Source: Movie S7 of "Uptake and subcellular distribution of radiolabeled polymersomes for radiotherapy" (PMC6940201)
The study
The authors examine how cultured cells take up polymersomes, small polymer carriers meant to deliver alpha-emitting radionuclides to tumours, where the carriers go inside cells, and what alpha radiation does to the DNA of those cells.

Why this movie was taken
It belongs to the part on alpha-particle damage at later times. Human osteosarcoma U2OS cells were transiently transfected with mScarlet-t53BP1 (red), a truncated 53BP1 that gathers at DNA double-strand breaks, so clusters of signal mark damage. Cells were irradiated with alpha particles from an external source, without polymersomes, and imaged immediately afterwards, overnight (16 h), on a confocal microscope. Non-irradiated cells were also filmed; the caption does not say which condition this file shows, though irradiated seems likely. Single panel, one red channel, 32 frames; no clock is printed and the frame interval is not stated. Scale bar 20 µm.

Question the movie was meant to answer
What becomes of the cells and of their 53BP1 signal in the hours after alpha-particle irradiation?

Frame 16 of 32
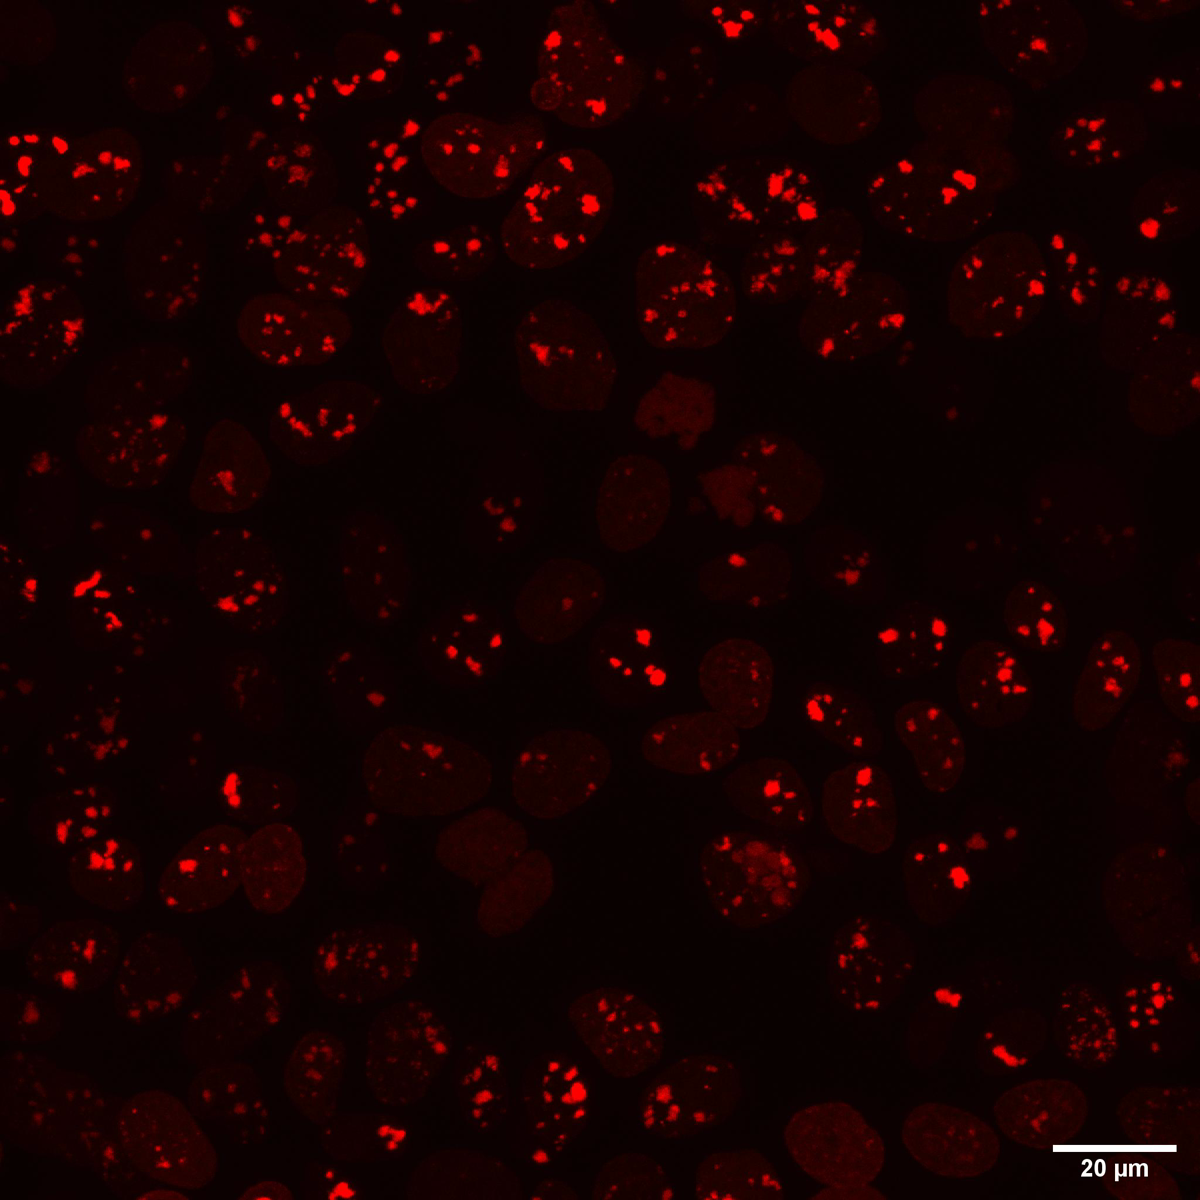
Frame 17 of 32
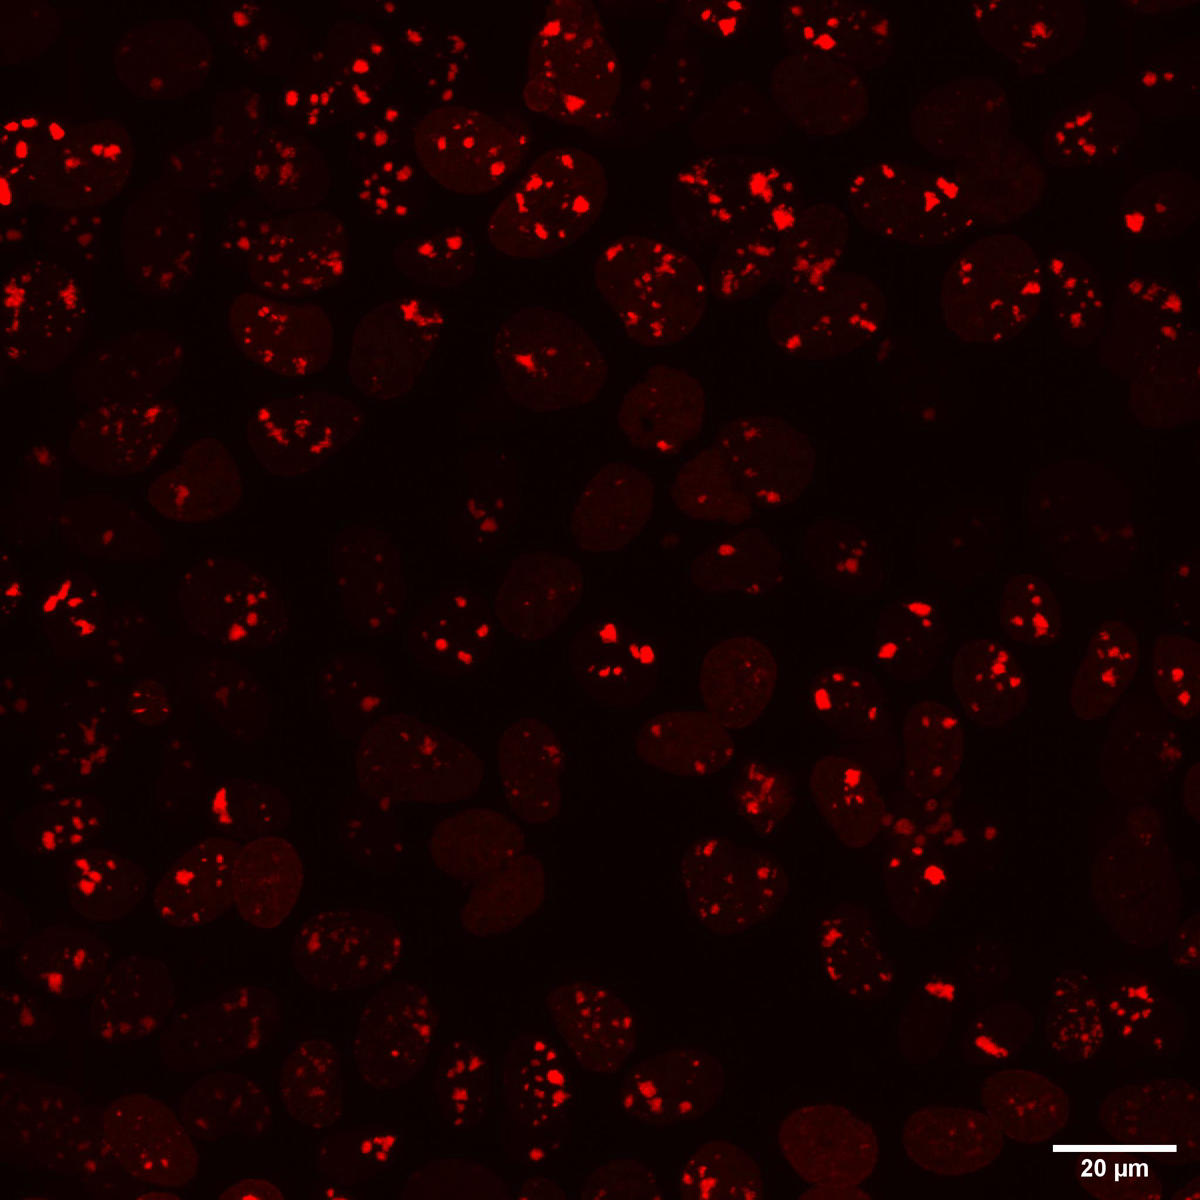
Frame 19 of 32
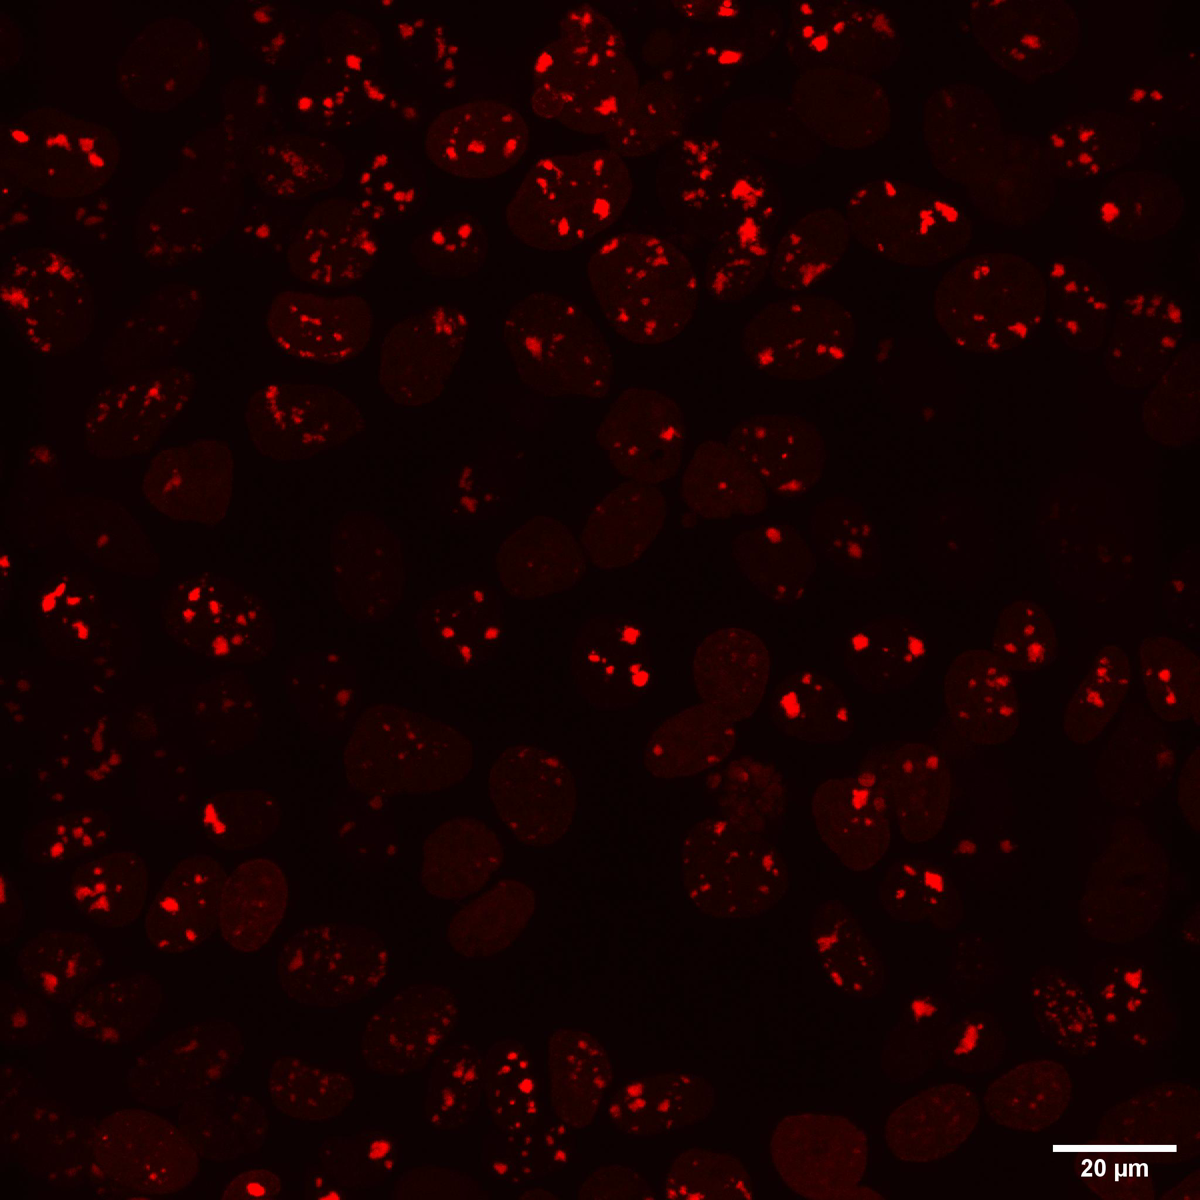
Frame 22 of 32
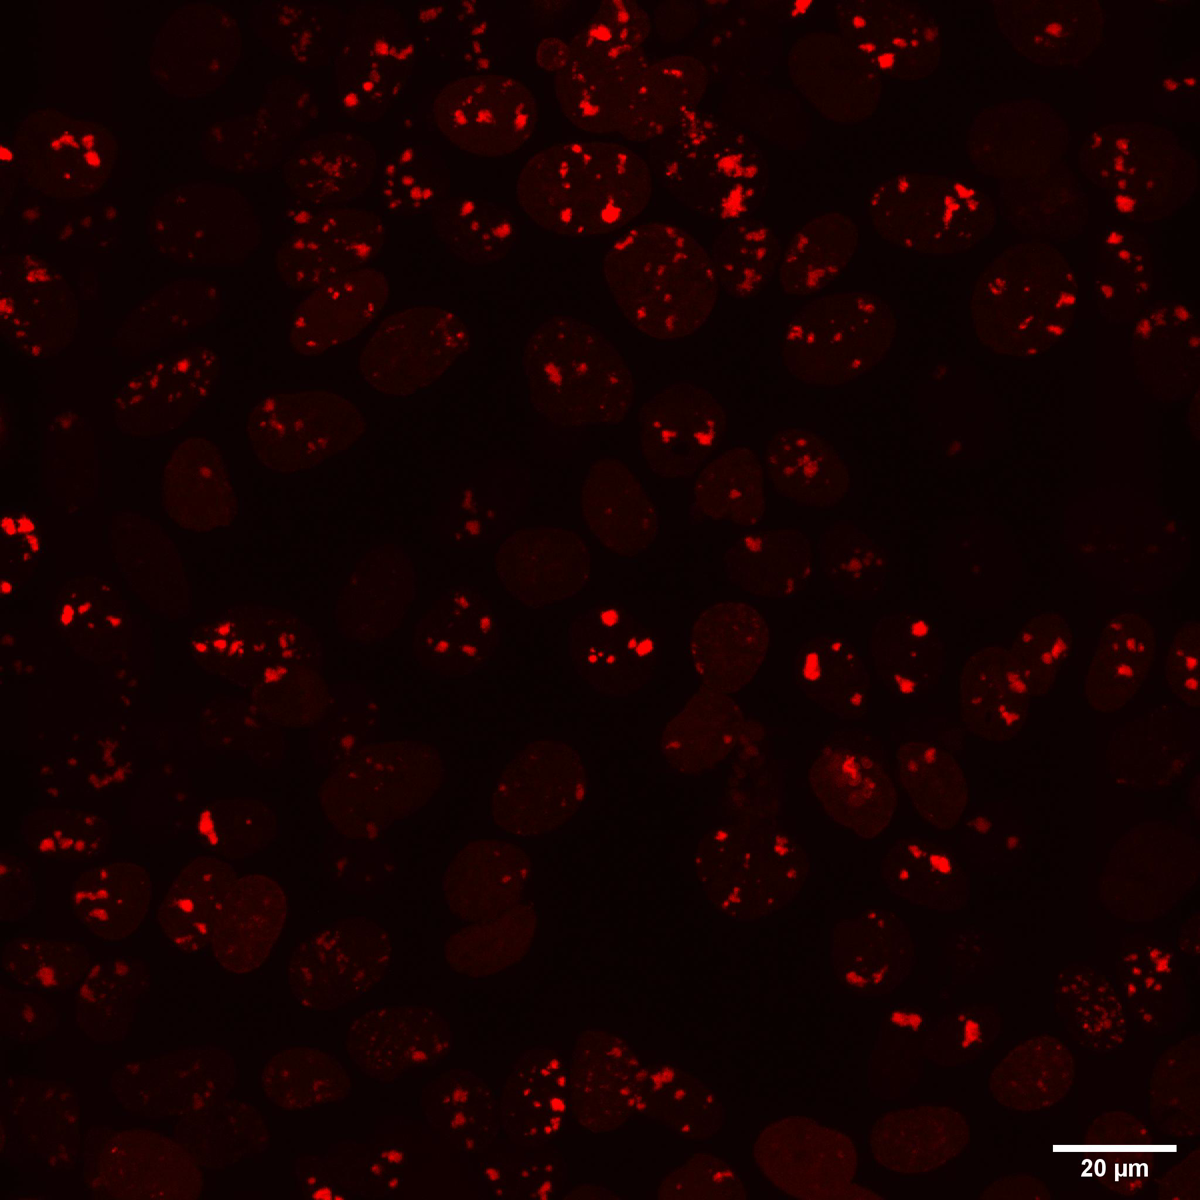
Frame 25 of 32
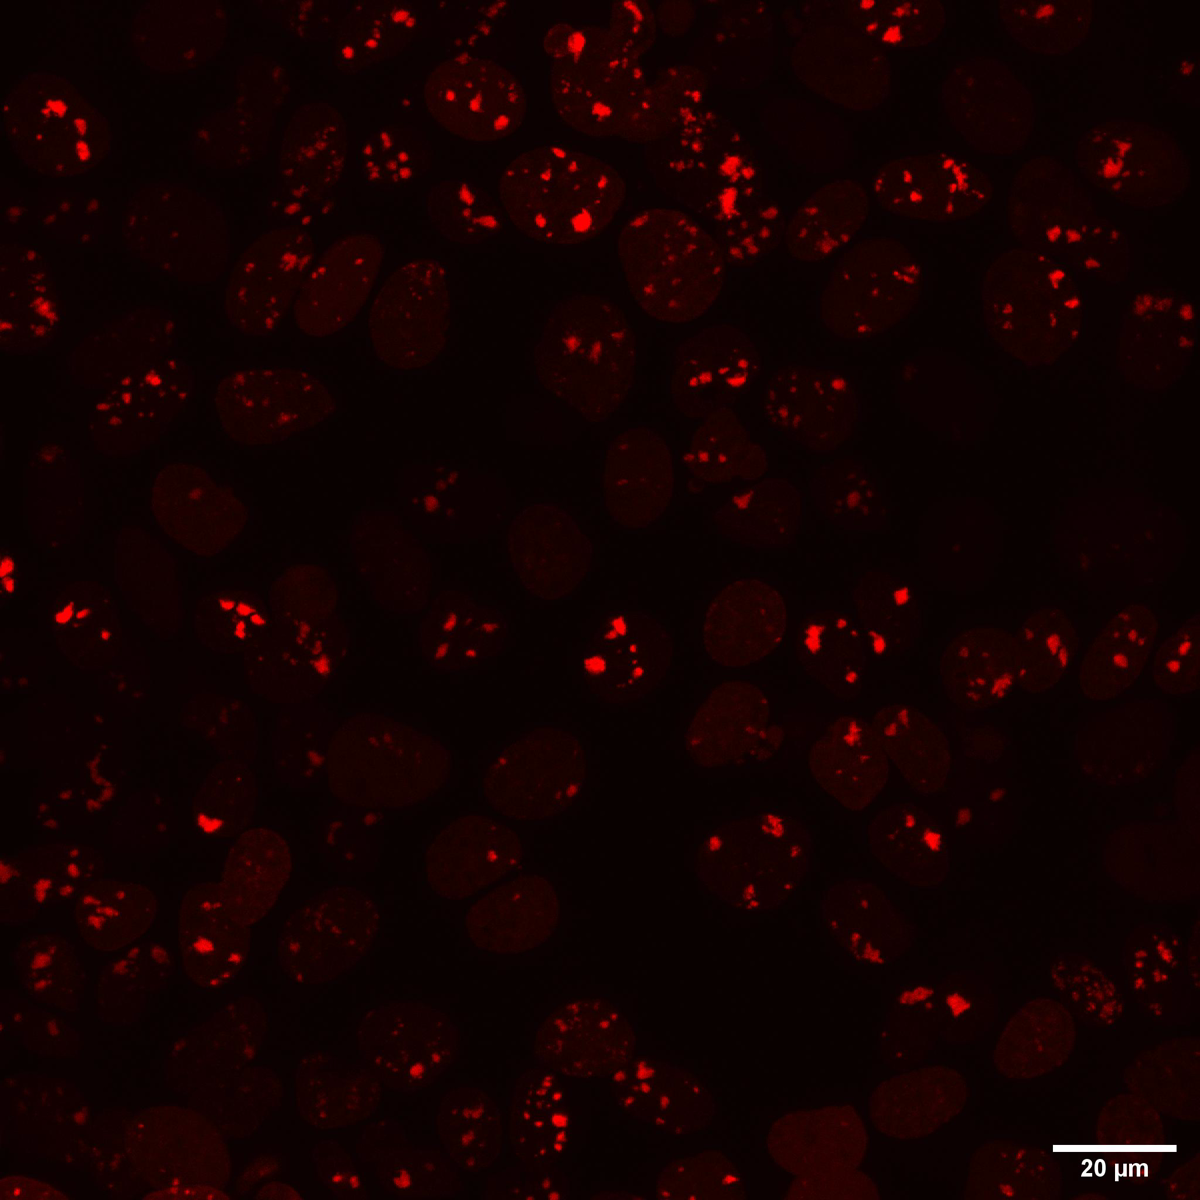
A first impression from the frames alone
Daughters of a marked cell build up 53BP1 domains for hours while the culture's signal falls. In the frames, both daughters lack clear foci in frame 16. The upper gains one bright edge domain (17-19), a second cluster (22), a chain (25) and several large domains by 30-32; the lower goes from one focus to about three and then larger patches. This opposes the field-wide decline. Re-marking of inherited breaks on G1 entry is known from other work, but growth over many frames is slower than simple reloading. Inference: new breaks may arise after division (bridge or micronucleus damage, under-replicated DNA, entry into S phase), or domains may slowly spread and merge. A speck beside the lower daughter fits missegregation.

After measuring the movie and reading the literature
Daughter cells rebuild the DNA-damage mark after division
In one alpha-irradiated cell that divided, both daughters began without the damage mark and regained it over about 5 to 7 hours, and the daughters of a little-marked cell in the same dish did a weaker version of the same thing; whether the regained mark shows old or new breaks is untested.

What cannot be tested comes first: there is no unirradiated movie, no DNA label, no depth and no second damage marker, so cause is inferred. The one available test of inheritance, comparing daughters with mother, came out mixed.

What is seen is clear. A U2OS cell with many large 53BP1 clusters divides at frames 14-16. Its clusters shrink beforehand from about 91k grey units (frames 4-7) to 3k (frame 14), and the newborn nuclei have no foci at frame 16. Both daughters then regain the mark: the upper climbs to 67k at frame 25, plateaus and falls; the lower stays below 10k until frame 23 and reaches about 32k by frame 30. At 30 min per frame, read from Figure 4G, these rises last about 4.5 and 7 h. A touching neighbour does not rise and most linked nuclei lose signal, though 2 of 19 gain, one apparently undivided.

Is this inherited damage? In raw signal the daughters together return to the mother's maximum, 91k, and stop (1 of 1 pair). Relative to nucleoplasm they exceed it about 1.5-fold. Bleaching, dilution or depletion of the free pool would each change the meaning of that number, and they cannot be separated here. Slow gain is not special to this pair: a mother with one small focus gave daughters that also gained slowly, one only 6 h after division, to 20k together. In all, 6 of 6 daughters of 3 seen divisions began without foci, 5 of 6 clearly regained them, and 4 of 4 followed long enough grew for 3 h or more. Gradual G1 reloading on inherited lesions remains the best account, about 60%; breaks made after division, about 25%, fit the lower daughter's late rise and the normalised excess. A small body beside that daughter may be a micronucleus, but this is unproved.

The paper shows this very cell as Figure 4G, only to say that damaged cells can divide. Its 'non-irradiated' Figure 4F appears to be the little-marked cell of this same field, so it is not an independent control. Return of 53BP1 in G1 is known, and arrival over hours was measured in PMC8035210. What is left is a measured time course from one alpha-irradiated family: a new case of a known behaviour, of modest interest.

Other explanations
1. New breaks after division (bridge, micronucleus, S entry): about 25% as main cause, more as a contributor in the lower daughter. For: normalised excess about 1.5 times the mother's, late rise at frames 24-30, lobed nucleus and small side body. Against: raw sum stops at the mother's level, upper daughter plateaus, no bridge seen, side body did not brighten. Untested without DNA label or gammaH2AX. 2. 53BP1 nuclear bodies on under-replicated DNA: about 10% for the marked pair; the likelier reading of the single bodies in the little-marked pair. For: late body in both sisters. Against: many large clusters and a heavily marked mother. 3. Focus change or nuclear shape: under 5%; explains jitter, not nine successive rises beside a flat touching neighbour. 4. Display scaling or drift: under 2%; the field and most linked nuclei fall. Not a rival but a limit: at least one apparently undivided nucleus also rose (25.8 to 60.7k), so a rise is not exclusive to daughters.

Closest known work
Nearest opened: PMC8035210, live 53BP1-GFP in RPE1 after mitosis: foci arrive within 4 h in nuclei that are not multinucleated and after 2-11 h in multinucleated ones, where the number keeps increasing through late G1. Same: delayed, progressive gain after mitosis. Differs: CENP-E inhibition, arrival time and number rather than integrated signal, no radiation. PMC4270212 (opened): 53BP1 leaves deprotected telomeres at G2/M and returns in G1 daughters; breaks made in mitosis load it in G1. PMC5751214 (opened): review of symmetric 53BP1 bodies in daughters from mother-cell lesions. PMC6751209 (opened): fixed-time 53BP1 foci after mitotic release. PMC5597640 (opened): G1 53BP1 bodies after BRCA2 loss. PMC7555951 (opened): alpha versus X-ray 53BP1 in living cells; no mitosis or daughter passage found. PMC4479605 (opened): 53BP1 foci tracked over generations in MCF10A; re-marking kinetics not found in passages read. PMC5855741 (abstract only): alpha foci in U2OS for 75 min. Left as new: a measured time course for one alpha-irradiated mother and her two daughters.

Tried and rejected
Saturation, focus and scaling as sole causes. Growth to frame 32 in the upper daughter: rejected. Uniqueness to this pair or to daughters: rejected (other pairs gain; at least one apparently undivided nucleus rises). My earlier wording that the daughters do not exceed the mother: withdrawn, since it holds for raw signal only. Frame-1 pair sums at frames 3-8: not used, because a neighbour's clusters overlap the masks. The neighbour curve stops at frame 29. Masks of the touching daughters at frames 27-32 are approximate. Whole-field shifts of up to about 14 px per step were handled with per-nucleus centres set by hand.

